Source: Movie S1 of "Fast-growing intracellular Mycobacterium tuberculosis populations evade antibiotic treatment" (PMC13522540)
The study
The authors infect human macrophages derived from induced pluripotent stem cells with Mycobacterium tuberculosis (Mtb) H37Rv, film them live for days, and measure bacterial growth inside single macrophages, with or without antibiotics.

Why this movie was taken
It illustrates the imaging and analysis pipeline on one whole field. Left, microscopy: macrophages express EGFP (green); bacteria express E2-Crimson (apparently the magenta). Middle, the same images with yellow outlines from automated cell segmentation, made on the EGFP channel. Right, tracks of segmented cells (cyan on black). Fields are 3 × 3 mosaics about 904 µm wide, confocal, with three z-slices 2 µm apart. Imaging starts about 24 h after infection; the printed clock runs from 0.0 to 76.5 h, about 30 min per distinct frame. Scale bar 200 µm. The bacterial strain and any antibiotic in this field are not stated; it may be an untreated wild-type control.

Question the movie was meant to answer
Can individual macrophages in a crowded infected field be outlined and followed over days, and how do the cells and the bacterial signal change?

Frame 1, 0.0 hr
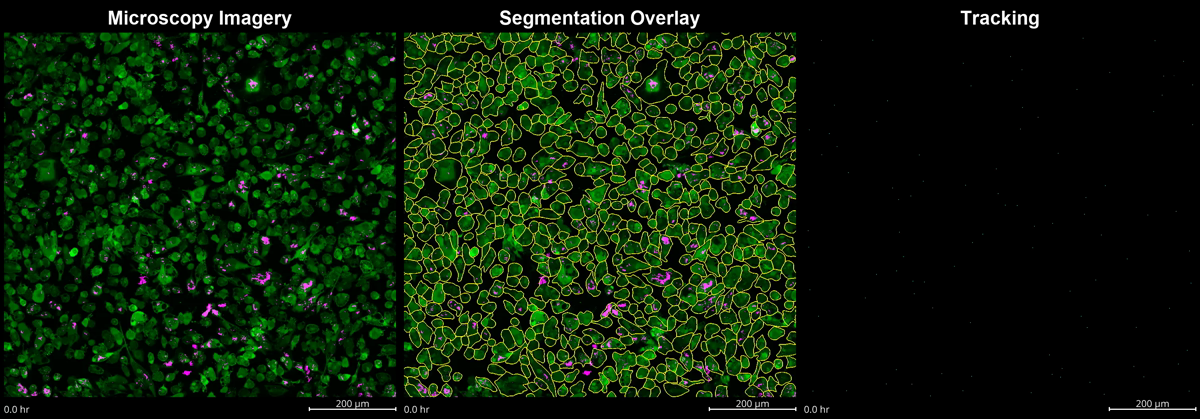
Human macrophages, professional phagocytes that engulf microbes into phagosomes and normally acidify and degrade them, carpet this field about a day after meeting Mtb. Work in other macrophage systems shows that Mtb resists this route: it limits phagosome maturation, can damage the phagosomal membrane with its ESX-1 secretion system and reach the cytosol, and can eventually kill its host, releasing bacteria that neighbours may take up. Mtb divides roughly once a day at best, so days of filming are needed to learn which cells restrain it and which let it grow.

EGFP fills the macrophages, reporting cell shape and, while the membrane holds, an intact cytoplasm; E2-Crimson reports bacterial load. At this point the layer is dense and largely intact, with hundreds of outlined cells, mostly rounded or polygonal and some elongated, separated by small gaps. Infection is uneven: many macrophages show no detectable bacteria, others hold small puncta, and a few sites carry large clumps. One of the largest forms an open ring, probably around the nucleus, inside a broad, dim macrophage, and another packs a small outlined host nearby. A forked aggregate in the lower middle and a few smaller ones lie where EGFP is scarce, so they are probably extracellular or remains of hosts that died before filming. Tracks are only faint starting points, far fewer than the outlined cells, so movement cannot yet be judged.

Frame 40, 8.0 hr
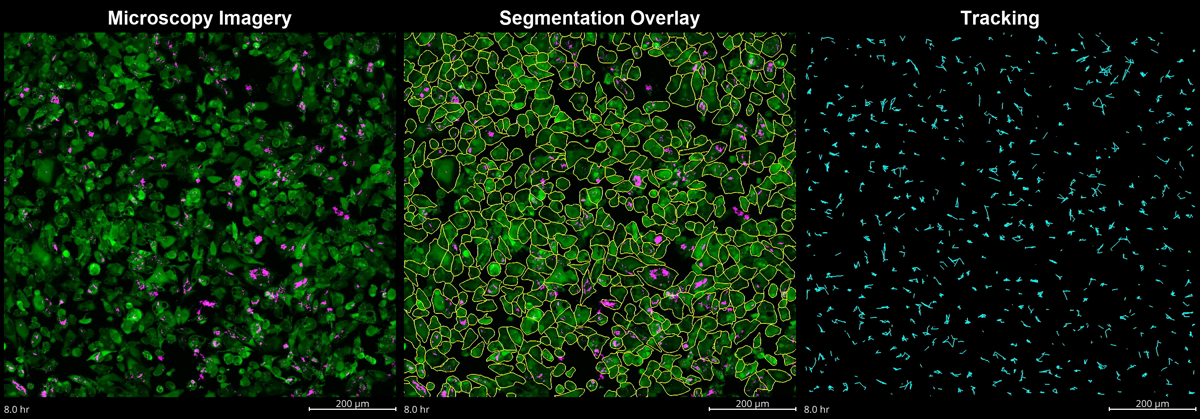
The macrophages spread slightly and crawl locally while the layer stays largely intact. Outlined cells widen from a median of about 480 to 590 µm² in the first 2 h. EGFP and E2-Crimson both brighten in those hours, so the early bacterial rise probably reflects settling or focus rather than replication. Most tracks span about 18 µm over 8 h, roughly a cell length or less. Their common first step is a shift of the whole field of about 7 µm, not migration; beyond it they show no clear shared heading, which suggests actin-driven wandering rather than mass recruitment to bacteria.

Mtb has no flagella, so clumps that shift or break up are probably being carried or pulled apart by hosts. The large ring-shaped clump stays inside its broad, EGFP-positive host throughout.

A bright, rounded, infected macrophage in the upper part of the field frays at 1.0 to 1.5 h, then loses most of its EGFP by 2.0 h and nearly all by 6.0 h. A small Mtb clump remains where it stood at 8.0 h, so the host probably died with membrane rupture rather than detaching.

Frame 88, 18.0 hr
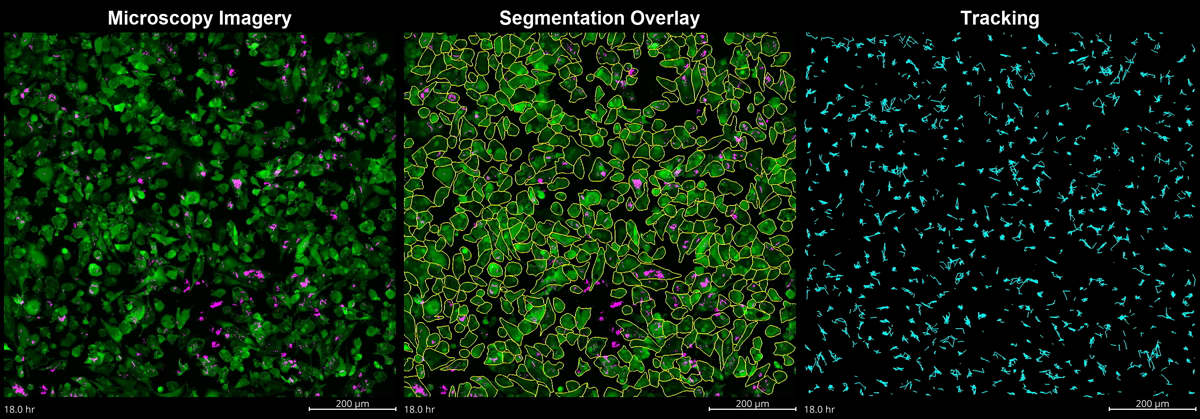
Infected macrophages are now dying abruptly and exposing their bacteria. In the lower middle of the field, a bright, rounded host loses its EGFP between 8.0 and 8.5 h, and a smaller one between 11.0 and 11.5 h; each leaves its clump in place. EGFP also fades around the neighbouring large aggregate by about 10 h. Loss of cytoplasmic EGFP within 30 min, with E2-Crimson left behind, fits membrane rupture. Neighbours do not refill this gap, where EGFP cover falls from about 29% to 15% by 18 h.

Some exposed Mtb is handled. Near the field's centre, a clump loses its EGFP surroundings between 11.0 and 12.0 h and lies bare until 13.0 h; at 13.5 h it lies within a bright macrophage, which carries it off, so it was probably engulfed. From 12.0 h, an elongated macrophage meets the clump left earlier in the upper gap, and the clump is dragged to the gap's edge. In other human macrophages, uptake of dead infected cells often kills the next host (PMC5319838).

A third clump, inside a dim, spread macrophage, vanishes between 13.0 and 13.5 h, too fast for digestion, so it probably left the focal slices or was moved. Tracks thicken into local knots without converging on exposed bacteria, and total bacterial signal does not rise.

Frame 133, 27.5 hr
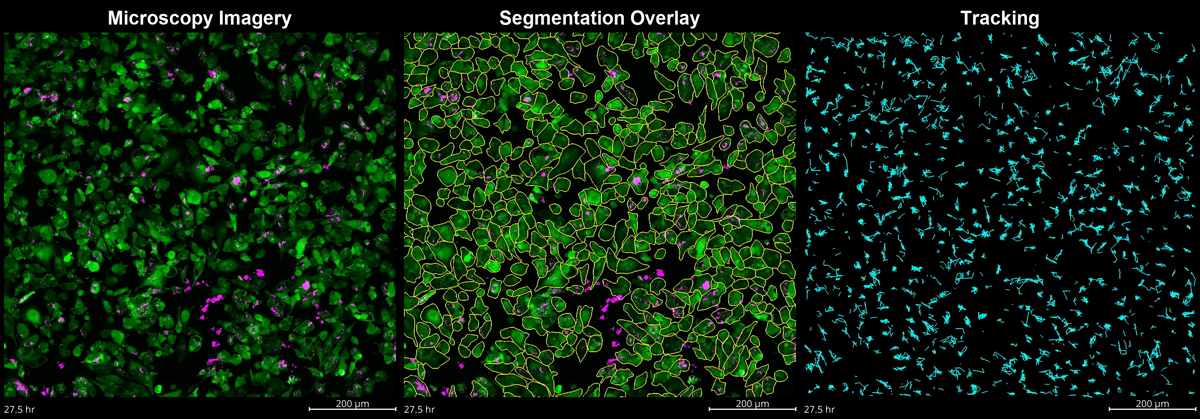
Several heavily infected macrophages are lost in these hours, and the layer thins one or a few cells at a time, from about 361 to 344 outlined cells. The broad host of the ring-shaped clump draws in around its bacteria and brightens by 19.5 h, then loses its EGFP by 21 to 22 h, leaving two bare, compact masses. Toward the lower left, another infected macrophage contracts from a spread shape into a small, bright body and is a bare clump between 25.5 and 26.0 h. At the foot of the lower-middle gap, a host packed with bacteria condenses at 25 to 26 h and exposes a bar of Mtb by 26.5 h. Contraction followed by sudden EGFP loss therefore seems to be a common end, probably loss of volume before membrane rupture.

In the lower-middle gap, the upper Mtb patch nearly doubles in area between 18 and 20 h, far too fast for an organism that divides about once a day, so clumps must have merged or moved into focus. Mtb can grow in necrotic macrophages (PMC5350509), but this jump is not evidence of it.

A heavy load does not mean immediate death: one macrophage near the centre keeps its EGFP around a large clump throughout. Tracks remain local, with no convergence on exposed bacteria.

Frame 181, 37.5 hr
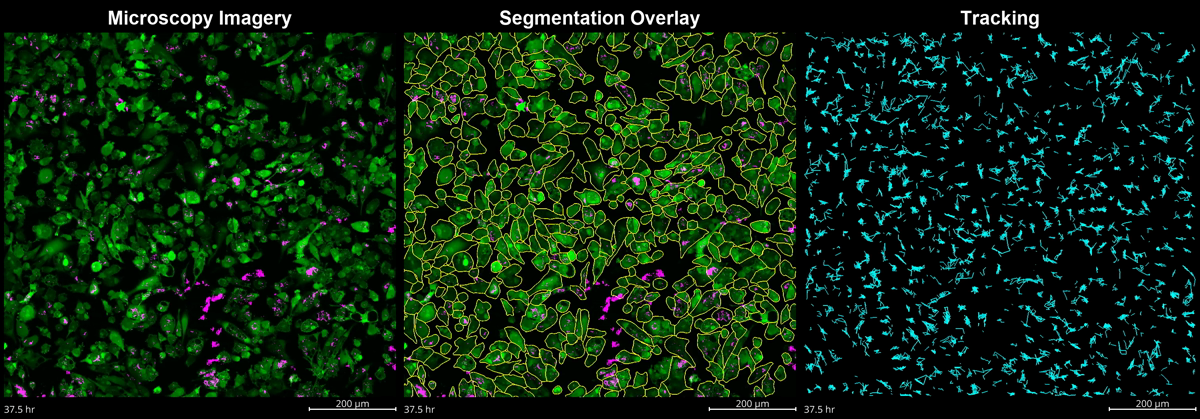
Surviving macrophages hold most of the layer through these 10 h, with only slow thinning, and keep remodelling their shape. Many near the centre become spindle-like, some lying side by side, probably because crawling cells polarise their actin and stretch along neighbours and free edges.

Beside the upper gap, two neighbouring hosts behave differently. A compact cluster in a bright, rounded group disperses or leaves focus between 28.0 and 29.0 h, whereas the elongated macrophage next to it keeps the string of puncta it already held at 27.5 h. Its cargo lies along the cell's long axis, as expected if host shape arranges the bacteria.

At one field edge, a macrophage gathers bacteria arriving at the border from 27.0 h, brightens by 29.5 h and has lost its EGFP at 30.0 h, leaving a bare mass. The rise in bacterial signal there therefore includes carriage from outside and does not need replication.

Near the upper left, a compact, EGFP-bright cell stays intact beside a bacterial clump, so brightness and compactness alone do not prove dying. The heavily loaded central macrophage also stays EGFP-positive. Exposed lower-middle clumps persist largely unengulfed, and neither their area nor the field's bacterial total grows clearly.

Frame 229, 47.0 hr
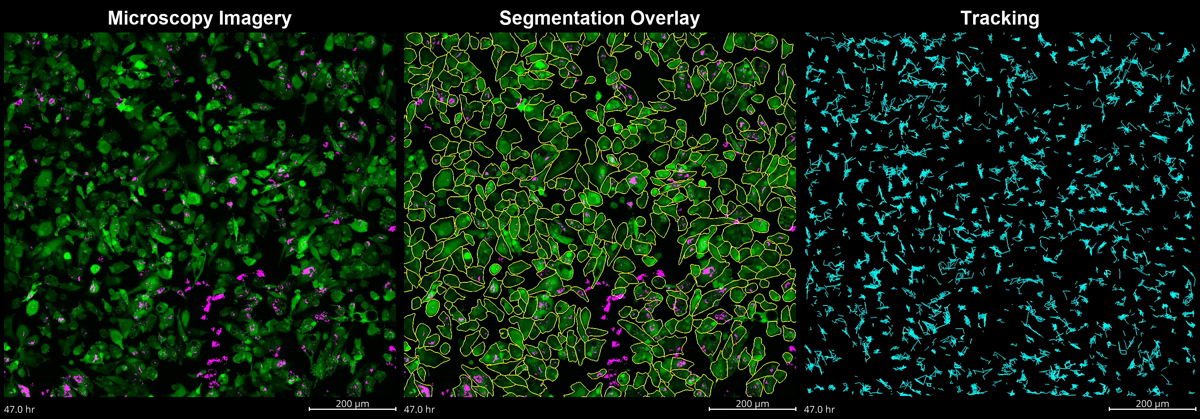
Host loss continues in one place while the rest of the layer thins only slowly. At the foot of the lower-middle gap, heavily infected macrophages lose EGFP in three steps: one group between 39.5 and 41.0 h, a rounded host between 44.5 and 45.0 h, and another between 46.5 and 47.0 h. Each leaves bare bacteria, so the exposed column extends downward. Uptake of neighbours' bacteria could link these deaths, as seen in other human macrophages (PMC5319838), but that transfer is not resolved here. Elsewhere most cells go on crawling locally, and tracks do not converge on bacteria.

Infected hosts can survive for long periods. Left of the lower-middle gap, a compact macrophage with a dense bacterial load keeps its EGFP throughout, and the central loaded macrophage also persists. Such hosts may be containing Mtb or simply tolerating it; EGFP cannot separate these.

The bright cell beside bacteria near the upper left touches a second bright macrophage by about 43.0 h, so the larger, lobed outline seen from 43.5 h is probably two cells in contact rather than one cell blebbing.

The older exposed patches keep their arrangement and area, so Mtb there shows no measurable growth over these hours.

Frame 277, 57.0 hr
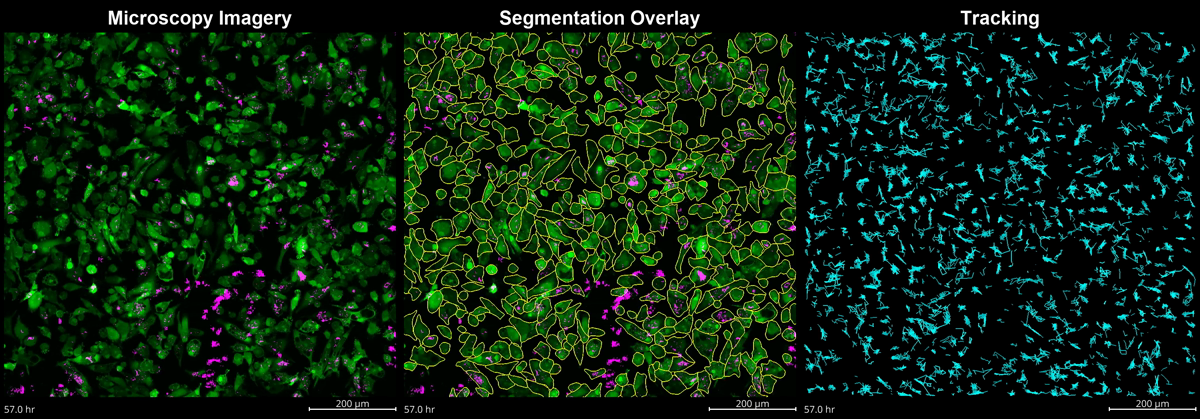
Macrophages still hold most of the layer, but bacteria are increasingly left without hosts: E2-Crimson in EGFP-poor surroundings rises from roughly a third to nearly half of the total, while the total itself hardly changes. Heavy infection may be catching up with one durable host. The compact, loaded macrophage left of the lower-middle gap keeps its shape through 55.0 h, then by 57.0 h is a smaller, brighter EGFP body around its bacteria. That fits condensation early in death, although EGFP has not been lost. The central loaded macrophage still persists, so bacterial burden alone does not set host fate.

The uppermost exposed Mtb patches in that gap rearrange into a thicker, diagonal mass. A macrophage lining the upper margin spreads over them from 53.0 to 55.5 h, when EGFP overlaps the bacteria, then by 57.0 h the mass lies bare again. Because Mtb cannot crawl, this cell probably pulled on the patch or tried to engulf it, without completing uptake. Beside it, an infected cell fades or moves off between 52.0 and 54.0 h and leaves its bacteria behind. Patch area grows by about a quarter within a few hours, so accretion explains it better than replication. The column below largely stays put.

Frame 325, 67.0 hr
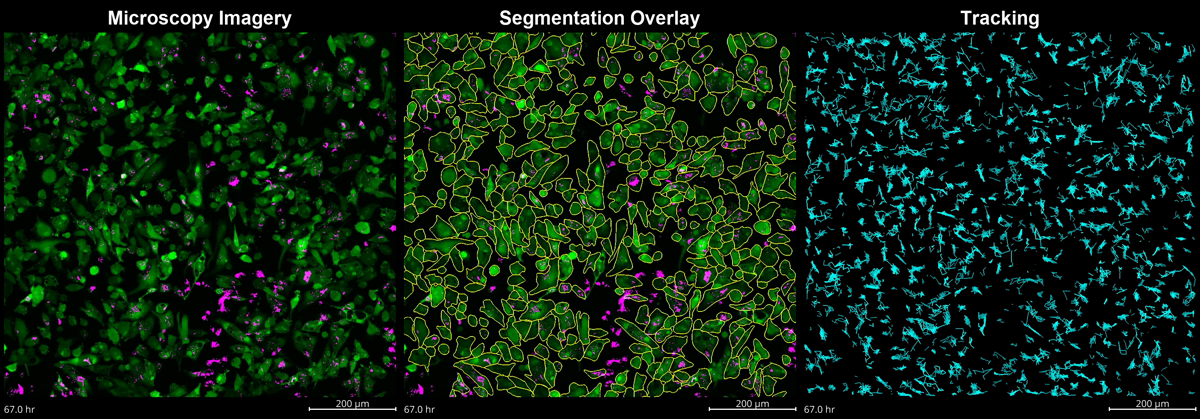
Several infected macrophages now lose their cytoplasm and expose their Mtb. The condensed host left of the lower-middle gap goes first: its EGFP disappears between 58.0 and 58.5 h, confirming that its shrinkage led to probable death.

The central loaded host still holds a full rim of EGFP at 62.0 h, contracts at 62.5 h, breaks into lobes at 63.0 h, and has lost nearly all EGFP by 64.5 h. Its survival was only a long delay. The clump it leaves is no larger than before, so rupture followed no visible burst of bacterial growth.

A small, bright, rounded infected neighbour loses EGFP between 64.5 and 65.0 h, leaving bacteria behind. The elongated macrophage beside the upper gap takes a different course: its already weak EGFP thins and is gone by about 64.0 h without obvious rounding, and its bacterial string keeps roughly the former host's alignment.

Fast EGFP loss with bacteria left in place favours membrane rupture over hosts crawling away. ESX-1 is a plausible cause, since Mtb lacking that system fails to kill human macrophages in other work (PMC5350509), but it is untested here. Neighbours have not visibly cleared these bacteria by 67.0 h, while most macrophages elsewhere stay intact. This newly uncovered Mtb need not mean growth.

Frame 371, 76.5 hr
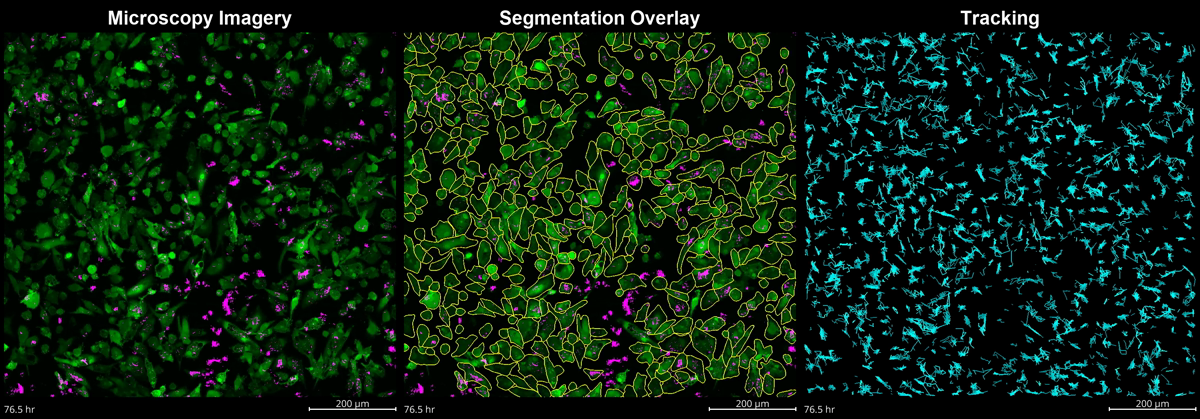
Infected macrophages keep dying one at a time, and three more follow the route of condensation, then sudden EGFP loss. Beyond the bare central clump, a bright, rounded infected host loses EGFP between 68.0 and 68.5 h. Left of the centre, a host that is spindle-shaped at 67.0 h rounds up by 68.0 h and is reduced to a bare clump by 69.5 h. Just above it, a small, bright host packed with bacteria holds EGFP at 70.0 h and has lost it by 70.5 h. This fits contraction followed by quick membrane rupture, though the death pathway is not reported.

Rounding alone does not predict rupture: a bright, round macrophage close by, without obvious bacteria, keeps its EGFP to the end.

The last host's bacteria lie against or within an EGFP-positive neighbour from 71.5 h, probably through uptake, whereas the spindle host's clump stays exposed although a macrophage touches it from about 72.5 h. The large central clump and lower-middle patches persist uncleared.

By 76.5 h about a third fewer cells are outlined than at 8.0 h, yet total E2-Crimson is within about 10% of its value then, and roughly half of it now lies in EGFP-poor surroundings. Infection has thus produced patchy host loss and exposed bacteria, with no net bacterial growth detectable across the field.

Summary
Macrophages engulf Mtb and try to contain it; EGFP marks hosts with intact cytoplasm, while E2-Crimson marks bacteria. At 0.0 h, about a day after infection, the layer is dense and unevenly infected; some large clumps sit inside hosts and a few are probably already extracellular. Macrophages crawl locally throughout, sometimes carrying or dragging bacteria. Host loss is steady rather than in waves: about 390 outlined cells at 8.0 h fall to about 260 at 76.5 h. Infected hosts commonly contract into bright bodies, then lose EGFP within about 30 min to 2 h and leave Mtb in place, as between 8.0 and 8.5 h in the lower middle, by 22 h around the large ring-shaped clump, from 26 to 47 h at the foot of the lower-middle gap, at 58.5 h left of it, from 62.5 to 64.5 h in the central host, and from 68.0 to 70.5 h in three more. E2-Crimson in EGFP-poor surroundings rises from about an eighth of the total at 8.0 h to about half, while the total stays nearly flat. The outcome is patchy host loss, not collapse.

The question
Largely yes for outlining, partly for following. Most EGFP-positive cells carry separate outlines from 0.0 to 76.5 h, even where crowded, while most exposed clumps do not. Tracks accumulate as short, local paths, consistent with following cells for days, but identity swaps and broken tracks cannot be checked here. The cells spread, elongate slightly, wander and are lost patchily. The bacterial signal becomes more exposed but shows no net rise: its total at 76.5 h is within about 10% of that at 8.0 h, and two isolated bare clumps keep their area for 55 to 66 h. By contrast, Mtb in the hosts chosen for a companion growth movie expands about four- to ninefold in 74 h. Local enlargements come in jumps too quick for Mtb division, so merging, carriage and focus explain them better. Growth inside some hosts could be offset by losses elsewhere; treatment is not stated for this field, and E2-Crimson need not report live bacteria.

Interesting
First, bacterial load alone does not set the time of death: the central host keeps EGFP around a large clump until 62.0 h, then ruptures although the clump has not grown. It may tolerate Mtb until its membranes fail. I am confident of the delay, not the cause. Comparing wild-type with ESX-1-deficient Mtb at matched loads, with a phagosome-damage reporter, would test this.

Second, exposed Mtb has two fates. One clump bared by 12.0 h is inside a bright macrophage by 13.5 h, and another is dragged to a gap's edge, yet lower-middle clumps stay uncleared from about 11 to 76.5 h and barely grow. Other work finds growth with a median doubling of about a day in dead macrophages (PMC5319838), so the stasis is surprising; drug exposure, bacterial death or poor nutrition could each explain it. Persistence is clear; the reason is a guess. A viability reporter in known untreated and treated fields would separate these.

Third, most dying infected hosts condense first, but the elongated macrophage beside the upper gap fades by about 64.0 h without obvious rounding. These may be different death pathways, with moderate confidence given few examples of the second. Membrane-impermeant dye, a caspase reporter and pathway inhibitors, filmed faster, could distinguish them.

